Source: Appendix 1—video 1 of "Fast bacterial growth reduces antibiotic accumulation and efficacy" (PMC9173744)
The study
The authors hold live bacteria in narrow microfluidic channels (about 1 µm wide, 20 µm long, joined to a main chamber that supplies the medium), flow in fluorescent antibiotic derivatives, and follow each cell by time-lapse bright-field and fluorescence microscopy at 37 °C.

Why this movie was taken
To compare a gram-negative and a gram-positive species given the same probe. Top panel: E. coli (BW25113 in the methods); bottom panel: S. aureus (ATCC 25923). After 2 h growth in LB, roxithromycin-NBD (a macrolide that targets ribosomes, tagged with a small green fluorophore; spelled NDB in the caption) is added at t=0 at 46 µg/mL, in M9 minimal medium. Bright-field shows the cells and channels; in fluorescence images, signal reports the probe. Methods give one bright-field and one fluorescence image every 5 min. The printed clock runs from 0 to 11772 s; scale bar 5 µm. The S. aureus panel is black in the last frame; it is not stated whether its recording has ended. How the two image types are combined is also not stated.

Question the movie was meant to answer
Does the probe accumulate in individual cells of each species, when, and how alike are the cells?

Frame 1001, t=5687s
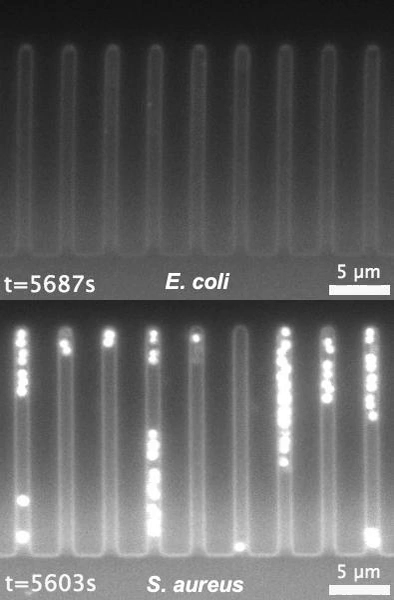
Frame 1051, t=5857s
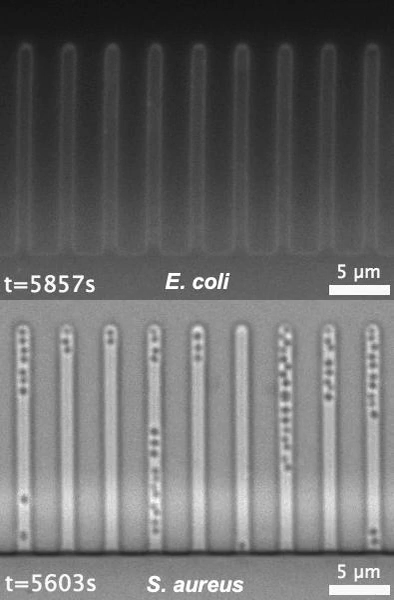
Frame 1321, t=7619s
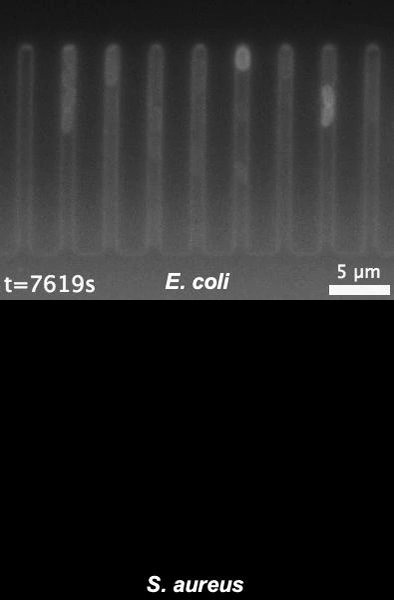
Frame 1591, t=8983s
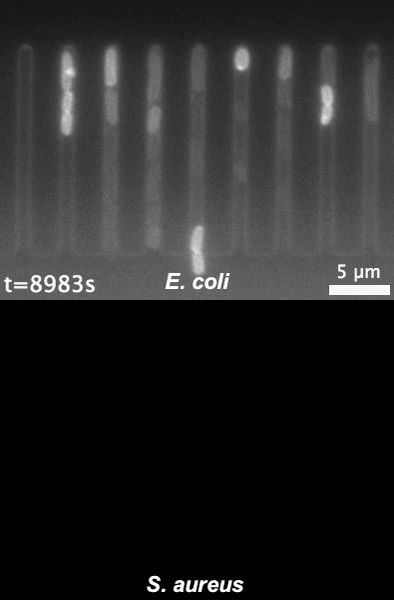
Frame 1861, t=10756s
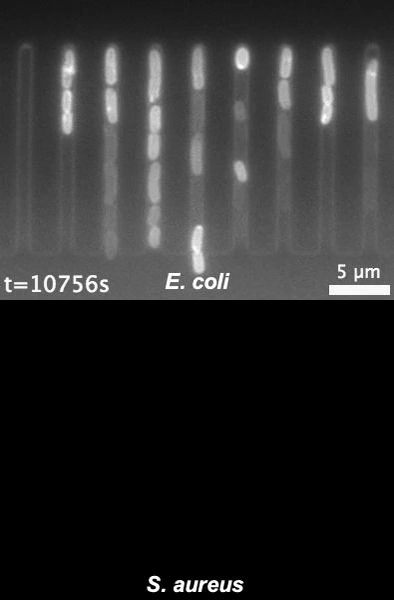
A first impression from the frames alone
E. coli cells farthest from the drug supply tend to load first and most. Frames: the first faint gains (about 4500-5700 s) are in closed-end rods of the third, sixth and seventh channels. At 11603 s the brightest rods of the third, seventh and ninth files are still at or next to the closed end, and mouth-side cells lag. The fourth file also filled mostly from its upper cells. Limited drug supply predicts the opposite gradient. Inference: closed-end cells may be old-pole mother cells, or may receive less nutrient or oxygen because neighbours nearer the mouth consume it, lowering the energy available for efflux. Notes 6-11 record individual closed-end cells but do not propose a general depth bias. Exceptions are the mouth pair of channel 5 and the third source of channel 6. Chamber glare hides faint excess near the mouth, but probably not the two- to threefold differences at the end.

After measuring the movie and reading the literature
Deepest E. coli cells tend to fill first
In E. coli held in dead-end channels, cells farthest from the drug supply tend to fill with a fluorescent macrolide first and most, a trend the source paper already plots and discusses.

Two limits come first. There is one field of E. coli with no repeat (the other movie is all S. aureus), and no measurement here can reach the cause.

Within that field the bias is there. If drug supply were limiting, cells nearest the chamber would fill first. Instead, comparing cells of the same channel, the deeper one ends brighter in 70 of 86 pairs and starts earlier in 60 of 86, with 16 against each (onset also has 10 ties). The closed-end cell loads first in 6 of 8 channels but is the brightest in only 4 of 8. Channel 8 is led by its mouth-side cell, channel 4 by its second cell, channel 5 ends brightest in its mouth pair, and channel 6 has a bright sixth cell.

Glare does not produce this: empty lumen stays below threshold and planted traces return their true onset. But a faint depth-dependent baseline precedes clear loading and inflates raw onset. Removing it lowers the correlation from 0.77 to 0.65, and without end cells the onset trend is borderline (p=0.056). Final signal still passes without end cells (p=0.004). Cells in a channel are relatives, so all these p values are optimistic.

S. aureus given the same probe does not show the trend overall (rho -0.31, 39 blobs), though its channels disagree.

The first reader's causes are untested. Starvation behind neighbours fits poorly: two-cell files load early, the pair at the chamber mouth is bright, and the paper shows more uptake in rich LB than in M9. Pole ageing is possible, since old daughters carry fewer ribosomes, but channels start with one to three stationary-phase cells that mostly divide at most twice before drug.

The source paper already reports the finding. Figure 3D-F shows, in 265 cells, earlier onset and higher saturation with more screening cells, weakly (r = -0.16 and 0.15). Its text calls this contrary to hypothesis, adds ciprofloxacin and linezolid, rejects oxygen limitation and leaves the mechanism open. Its Discussion finds position not significantly linked to growth or to tolC, ompC or rrnB expression.

One lead remains. At matched depth, the two unscreened cells of sparse files start before all seven cells of fuller files, suggesting depth or founder position matters rather than neighbours. It rests on two cells. Splitting the authors' 265 cells by depth and by screening number would test it.

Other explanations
1) Glare, focus or threshold artefact. For: background rises from 52 to 89 levels toward the mouth, and a 3-5 level baseline gradient exists among cells before clear loading, which inflates raw onset. Against: empty lumen flat, spikes recovered, final contrasts several-fold in ch6, 7, 9. As the whole explanation 0.05. 2) Chance or shared lineage in one field. For: one to three founders per channel, neighbours load in blocks, so cells are not independent and permutation p values are optimistic. Against: final signal falls with depth from the closed end in 5 of 6 larger channels; the same sign in the paper. 0.1-0.15. 3) Old-pole mother cells. For: old daughters grow more slowly with fewer ribosomes, and slow growth and low rrnB accompany more drug. Against: stationary-phase founders mostly divide at most twice, second cells lead in ch4 and ch8, and the paper finds no significant link of position with elongation or rrnB. 0.2. 4) Less nutrient or oxygen behind neighbours, lowering efflux energy. For: efflux matters for this probe class; medium is glucose-free M9. Against: two-cell files ch2 and ch8 load as early as end cells of full files (7282-8129 s raw; 7450 s baseline-subtracted for their second cells), the ch5 mouth pair is bright, the paper states uniform nutrients and oxygen, and population uptake is higher, not lower, in rich LB than in M9. 0.15. 5) Neighbours' exported drug raising local dose: untested (a check gives only neighbour growth effects). 0.1. 6) Supply limitation predicts the opposite order: rejected for this field.

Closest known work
PMC9173744 (opened; source, nearest): same trend, probe and device in 265 cells; uses number of screening cells instead of depth within each file. PMC8341779 (opened): same macrolide probe class in BW25113 in channels, heterogeneous uptake; no position trend in passages read. PMC7953842 (opened): ofloxacin in a mother machine, drug equalises in about a second; no position trend in passages read. PMC11578582 (opened): old daughters have fewer ribosomes; no channel-position drug uptake in passages read. PMC5938360 (opened): 15-20 µm channels of 0.9-1.0 µm width let end cells grow as in liquid. PMC6181935 (opened): efflux changes neighbours' growth. PMC6137065 (listing only): bacterial ageing. Left as new: nothing established; only the depth-versus-screening lead.

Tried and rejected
Glare as the whole cause. Raw onset alone, because cells have a depth-dependent baseline. A claim that the gradient clearly survives removing end cells: holds for final signal, borderline for onset. A rule that the end cell is always brightest: 4 of 8. Rod length. Drift. Supply limitation (wrong sign). Reading S. aureus as a clean opposite: signs are mixed. A test of pole age or energy state cannot be run: no lineage and no reporter.

